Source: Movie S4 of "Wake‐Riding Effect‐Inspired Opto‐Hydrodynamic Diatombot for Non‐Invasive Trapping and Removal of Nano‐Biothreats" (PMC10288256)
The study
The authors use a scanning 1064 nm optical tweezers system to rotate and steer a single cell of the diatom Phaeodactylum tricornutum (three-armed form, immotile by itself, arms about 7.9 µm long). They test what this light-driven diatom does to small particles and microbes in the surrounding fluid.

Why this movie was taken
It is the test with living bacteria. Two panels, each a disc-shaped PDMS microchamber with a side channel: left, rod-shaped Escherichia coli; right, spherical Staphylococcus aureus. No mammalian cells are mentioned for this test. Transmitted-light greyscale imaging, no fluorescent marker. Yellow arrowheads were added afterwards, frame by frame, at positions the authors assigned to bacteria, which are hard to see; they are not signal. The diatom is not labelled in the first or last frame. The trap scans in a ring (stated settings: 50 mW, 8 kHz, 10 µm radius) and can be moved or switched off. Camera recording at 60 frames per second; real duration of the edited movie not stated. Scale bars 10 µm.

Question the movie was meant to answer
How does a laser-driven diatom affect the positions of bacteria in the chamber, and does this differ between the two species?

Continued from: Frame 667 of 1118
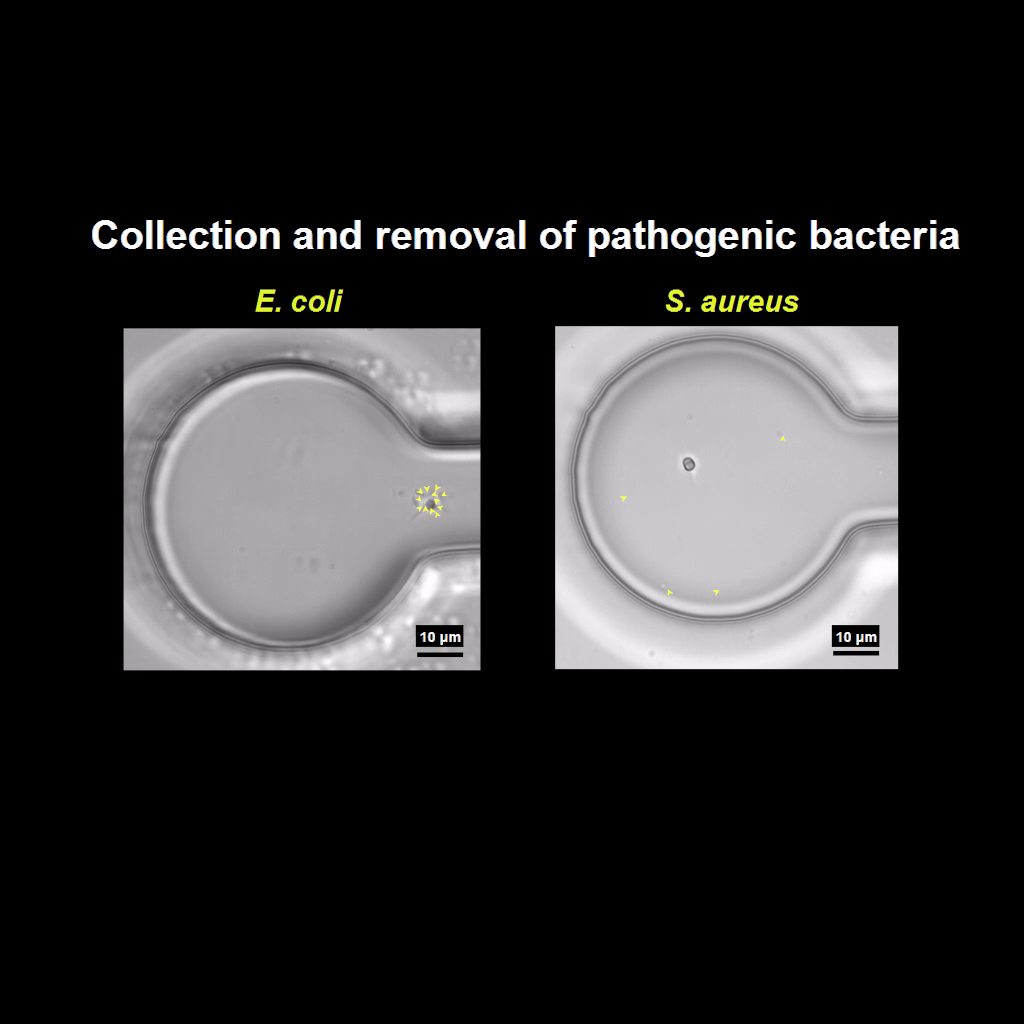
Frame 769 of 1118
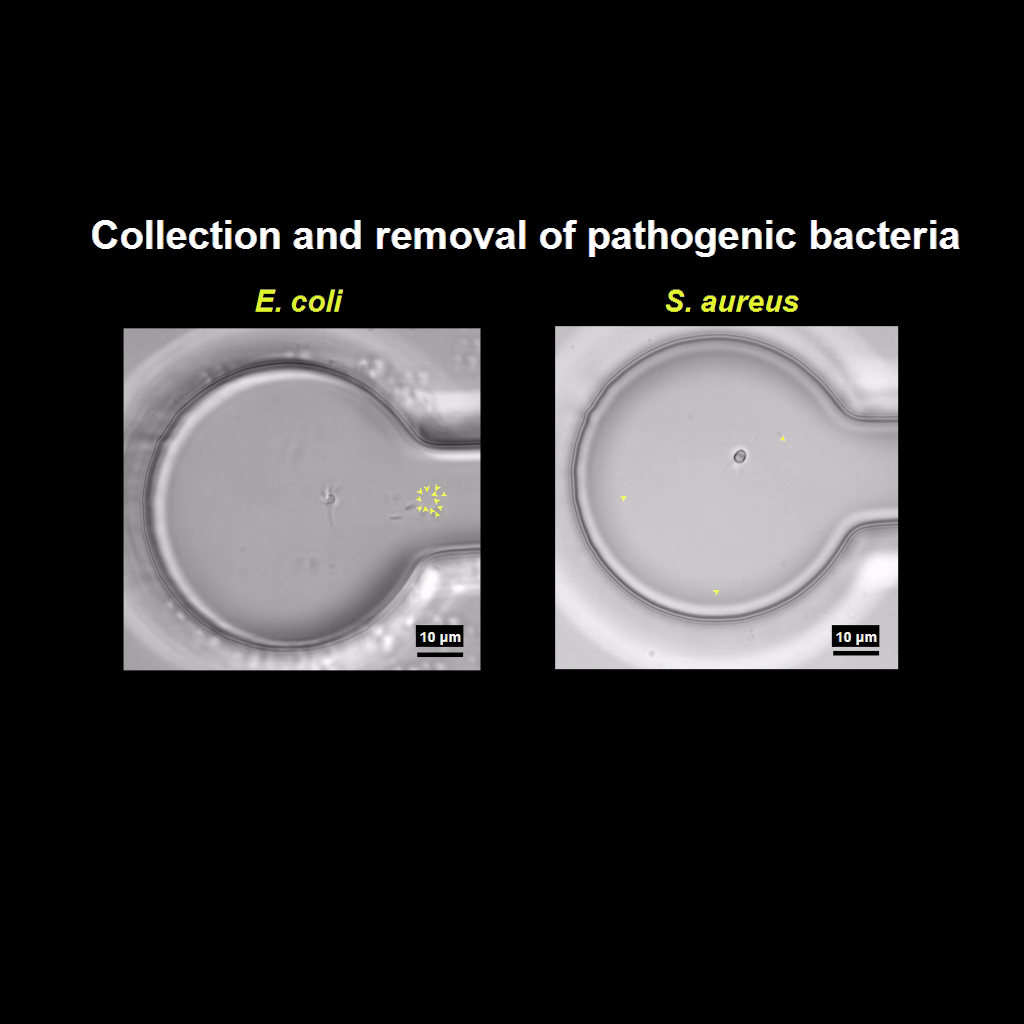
The *E. coli* diatom lets go of at least some of its collected rods. Dark rod-like bodies first lie along the chamber side of the marked ring with the diatom among them. The diatom is then drawn out toward the lower channel corner, with a rod between it and the ring, and next appears about 22 µm back in the chamber with three splayed arms. Two rods a few micrometres long stay at the mouth. They are probably *E. coli*, though unmarked, and their staying behind shows that they were not firmly attached. The marked ring stays where it was, so it cannot prove where the rest went.

The *S. aureus* diatom keeps looping counterclockwise (as viewed): one coccus mark slides about 7 µm along the lower wall, then appears about 28 µm farther, toward the channel, and vanishes when the diatom is about 1 µm from it, leaving three. The upper mark stays with the diatom about 3 µm away, beside a speck that does not move and may be debris.

The diatom's arm also changes heading, from lower left through down to upper right, in steps. Half a turn over several orbits is slow reorientation, not a spin that could itself drive the flow.

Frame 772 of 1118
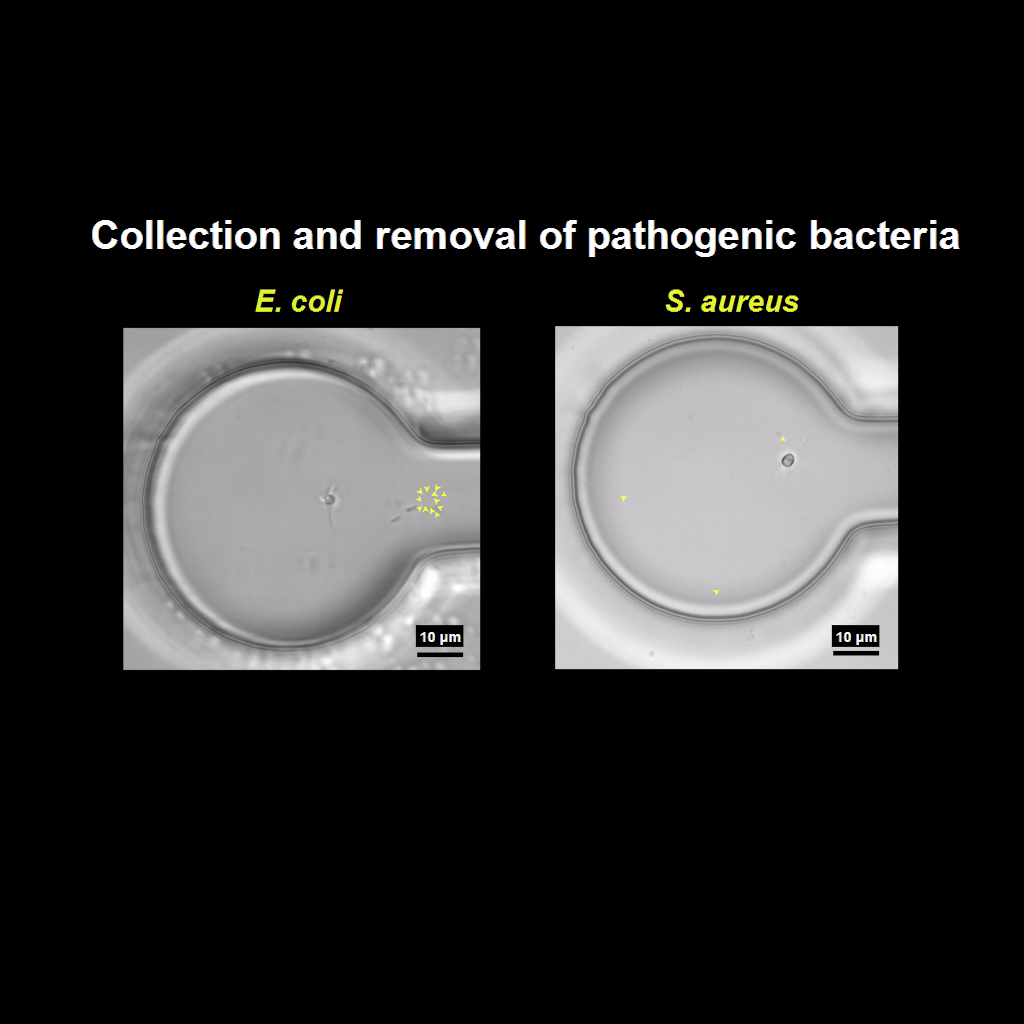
The probable *E. coli* rods at the channel mouth are free in the fluid rather than fixed to the wall. The lower one pivots by roughly 25–30° counterclockwise (as viewed) with almost no net displacement, and a fainter body beside the pair fades, probably as it leaves focus. Brownian rotation, residual flow or flagellar activity could each turn a rod in place. The diatom shows no matching turn or travel about 10 µm or more away, its long arm keeping its direction, so this is weak evidence for flow from the diatom. The marked ring is unchanged.

The *S. aureus* diatom is carried about 11 µm toward the channel, dipping and then rising as on the lower part of its counterclockwise orbit. Its arm keeps pointing to the upper right, so the cell travels along the orbit without turning over this stretch. It stops within 5 µm of the upper mark, whose fixed speck is probably debris and so cannot test capture. All three marks remain, so no collection is shown.

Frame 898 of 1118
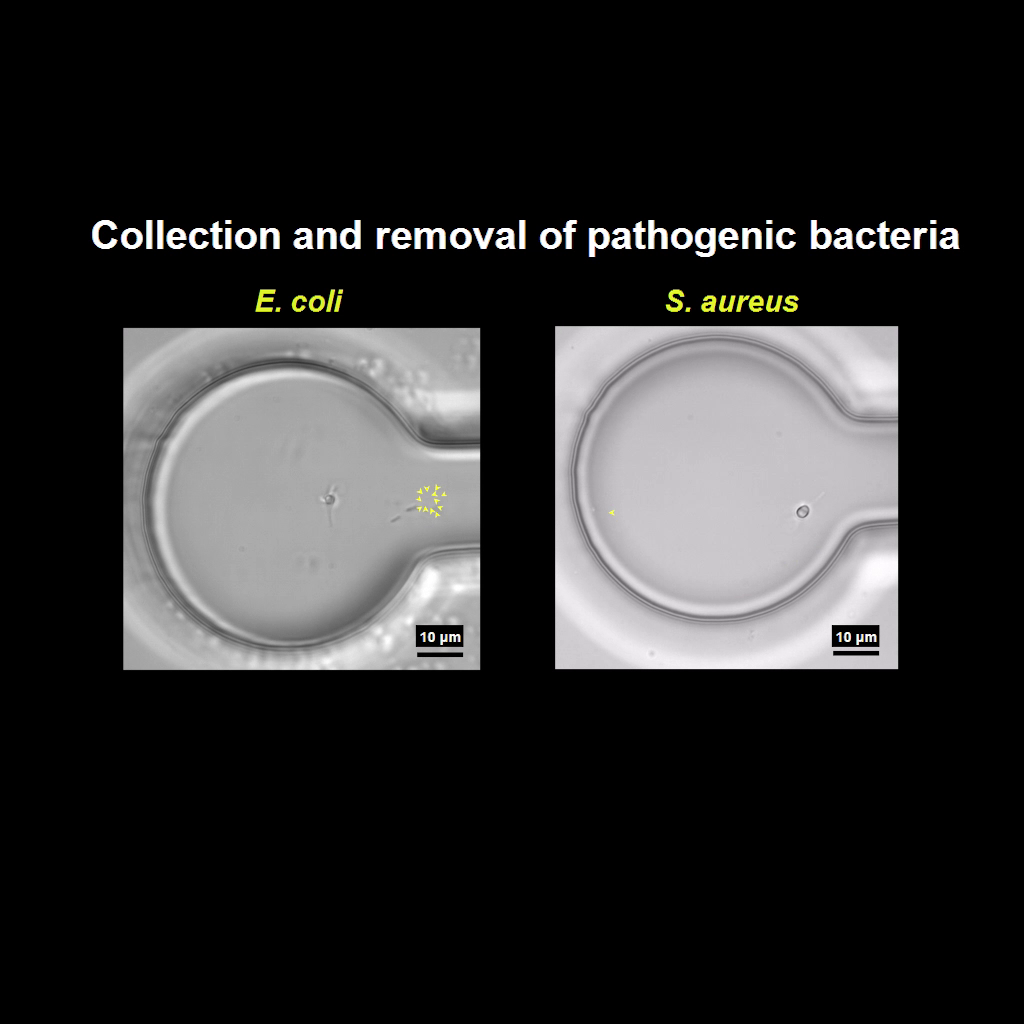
The centre of the *S. aureus* diatom's orbit now makes a tour of the outer chamber, and two of the last three cocci disappear. The cell keeps looping counterclockwise (as viewed) while its loop is moved, in the same sense, along the upper side to the far wall, then along the lower side and back to the channel. As it passes the far wall the coccus mark there shifts about 6 µm toward the wall. The lower mark then moves in several jumps, ending nearer the channel, with faint specks nearby in places, which fits viscous entrainment; it vanishes with the diatom about 4 µm away. The upper mark moves about 7 µm toward the channel and vanishes as the diatom comes within about 3 µm. Both losses therefore fit local collection. The speck once beside the upper mark never moves and is probably debris. One mark remains.

The arm keeps pointing to the upper right throughout about ten loops, so the stirring comes from orbital motion rather than spinning.

The *E. coli* scene, including its free rods, lacks even Brownian jiggle: it is a held frame, so it says nothing about what the released rods did next.

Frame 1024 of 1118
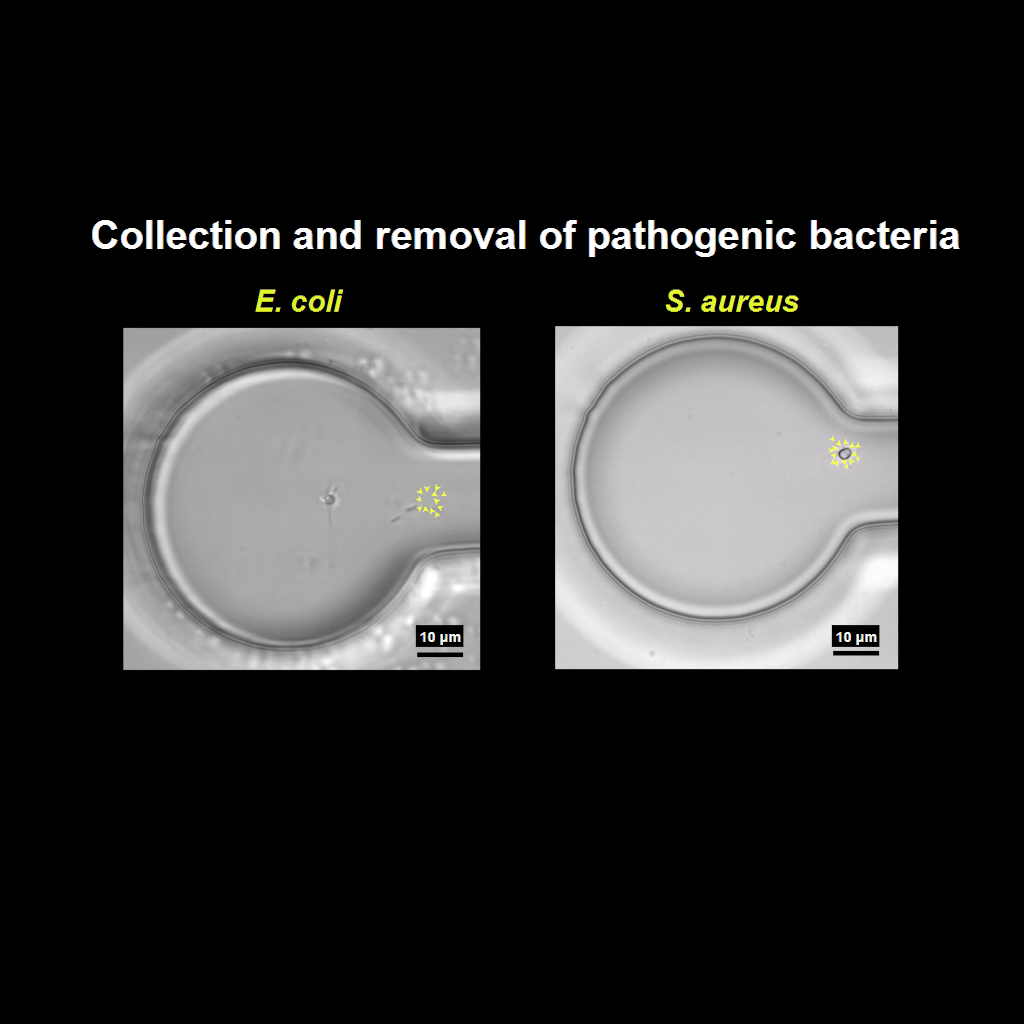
The *S. aureus* chamber now matches the *E. coli* outcome: the authors show the cocci gathered around the diatom at the channel mouth. Still looping counterclockwise (as viewed), the diatom is moved to the far side and comes within about 4 µm of the last far-wall coccus, whose mark then disappears, so local collection is plausible. The loop is moved back along the lower side to the region beside the lower channel corner. The diatom then stops orbiting and moves to the mouth, where roughly fifteen marks, near the starting number, appear around it at once.

Local flow or the trap probably carried the cocci unmarked, but none is resolved in the cluster, and export up the channel is not yet shown. The diatom's arm stays toward the channel side, swinging only some 35° over about nine loops, so it was an orbiting body, not a spinning one, that did the work.

The earlier, smaller loss of *S. aureus* now looks like slower clearance, and different routes and editing prevent a species comparison of rates. The *E. coli* scene is still the held frame.

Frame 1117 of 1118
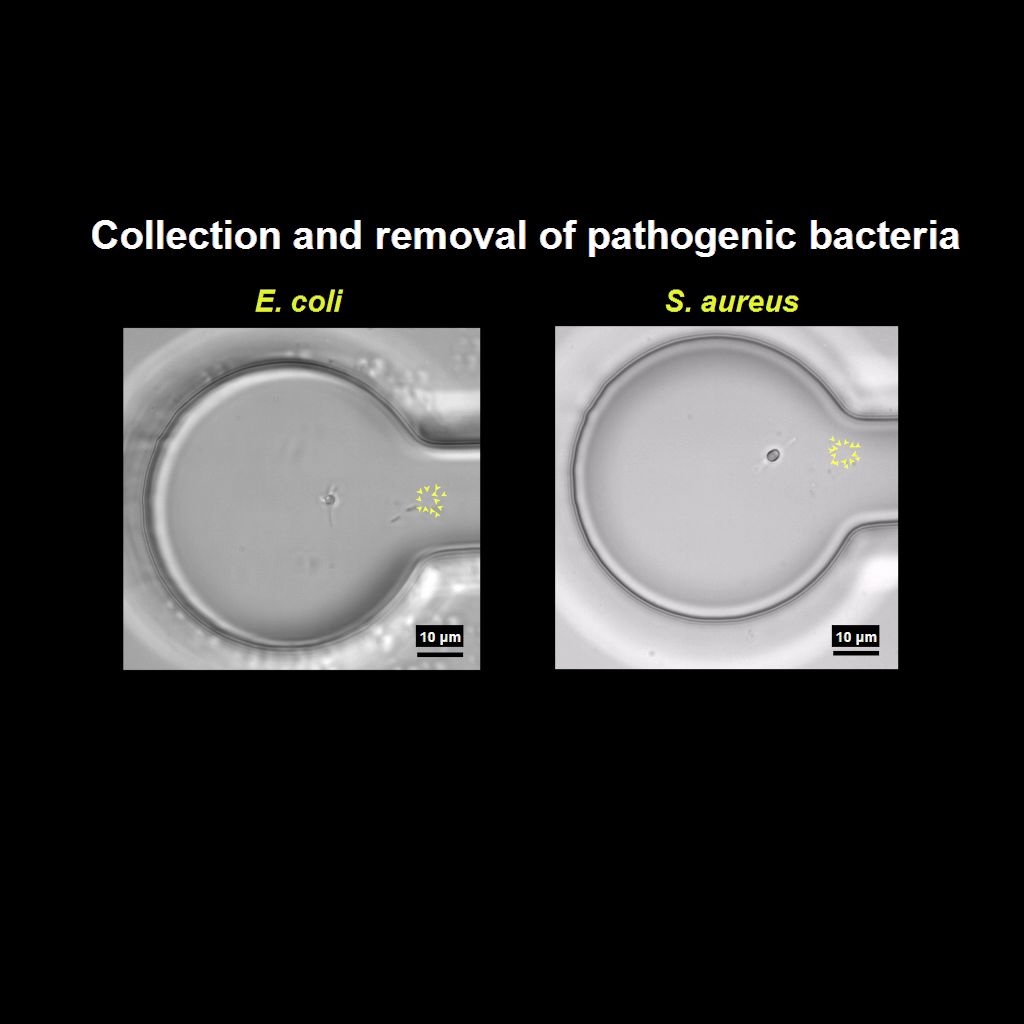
The *S. aureus* diatom has probably released at least some of its cocci. It first holds at the channel mouth, wobbling by about 1–2 µm within the fixed marks, with an occasional dark speck beside it, then is drawn about 16 µm back into the chamber and stops. Several small dark specks, about the right size for cocci, now lie beside and on the chamber side of the marks. After the diatom stops, some jiggle by about half a micrometre or change contrast, so they are probably free rather than stuck to it or to a wall. Brownian motion or leftover flow could move them. This strengthens the unmarked-carriage account, although the diatom's sharper core suggests a focus or tilt change that may also have revealed them.

Its arms keep one axis, as they did while it orbited. The *E. coli* scene is a held frame and adds nothing here.

Both species thus end gathered at the mouth and left behind, with no clear species difference. Passage up the channel, the "removal" step, is not shown, and some cocci may re-enter the chamber.

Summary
The immotile *P. tricornutum* cell works as a laser-driven orbiting stirrer and ferry: the trap supplies the motion, and viscous coupling to the fluid probably moves the bacteria. At frame 124, twelve *E. coli* and fifteen *S. aureus* are marked as dispersed. From about frame 159 both diatoms are carried round counterclockwise loops (as viewed), about 12 file frames each and 6–8 µm in radius, while the loop's centre is moved through the chamber. Marked rods fall to seven by 196, one by 322 and none by 376, nearly always vanishing with the diatom within about 7 µm; about a dozen marks surround the parked diatom by 415. Cocci are lost more slowly, with ten marks at 448, seven by 541, four by 667 and one by 898, while most mark shifts follow the diatom's orbital sense. About fifteen marks surround that diatom by 1024. Each diatom later leaves its cluster, by 769 with *E. coli* and 1117 with *S. aureus*, and probable bacteria remain at the mouth, suggesting release. Playback is edited, and the *E. coli* side is a held frame after about 773, so frame numbers give order rather than real durations.

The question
The movie answers partly. An orbiting diatom accompanies a change from dispersed bacteria to a cluster at the channel mouth, in *E. coli* (frames 124, 346, 415) and *S. aureus* (124, 667, 1024). Most of this rests on authors' marks, but some cells are resolved: one rod is swept round the chamber (163–263), one spirals into the diatom (265–275), and rods appear around the parked diatom (553–743). There is no laser-only control, so flow and direct trapping cannot be fully separated; movement at a distance favours flow, the final capture could involve both. Passage far up the channel is not shown. Both species reach a similar endpoint; *S. aureus* clears later, but different routes, editing and one chamber each prevent a reliable species comparison.

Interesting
First, a resolved *E. coli* rod barely moves before the drive, then travels more than half a circle counterclockwise while the diatom stays about 9 µm or more away (163–263). Distant cocci marks follow the same sense. The orbit probably sets up a chamber-wide vortex. Confidence is moderate to high for the motion, moderate for the cause; light-driven rotors are known to move unlit particles by flow alone [PMC6418258]. Tracer beads, with reversed orbits and a laser-only control, would test it.

Second, the diatom orbits without spinning. Its arm keeps nearly one heading over many loops (469–541, 757–1003) and changes it only in occasional steps, as in the authors' separate movie of a diatom on a ring. The stirring probably comes from a body dragged along a circle. Confidence is fairly high, since whole-turn coincidences over so many samples are unlikely; full-rate arm tracking would settle it.

Third, a rod circles the cell and closes from about 7 to 3 µm (265–275), yet rods are left free when the diatom withdraws (735–772). Holding may be hydrodynamic and reversible. Confidence is moderate for the events and low for the mechanism. Labelled motile and flagella-less strains, with viability staining and laser-off recording, would separate flow, trapping, swimming and laser injury.

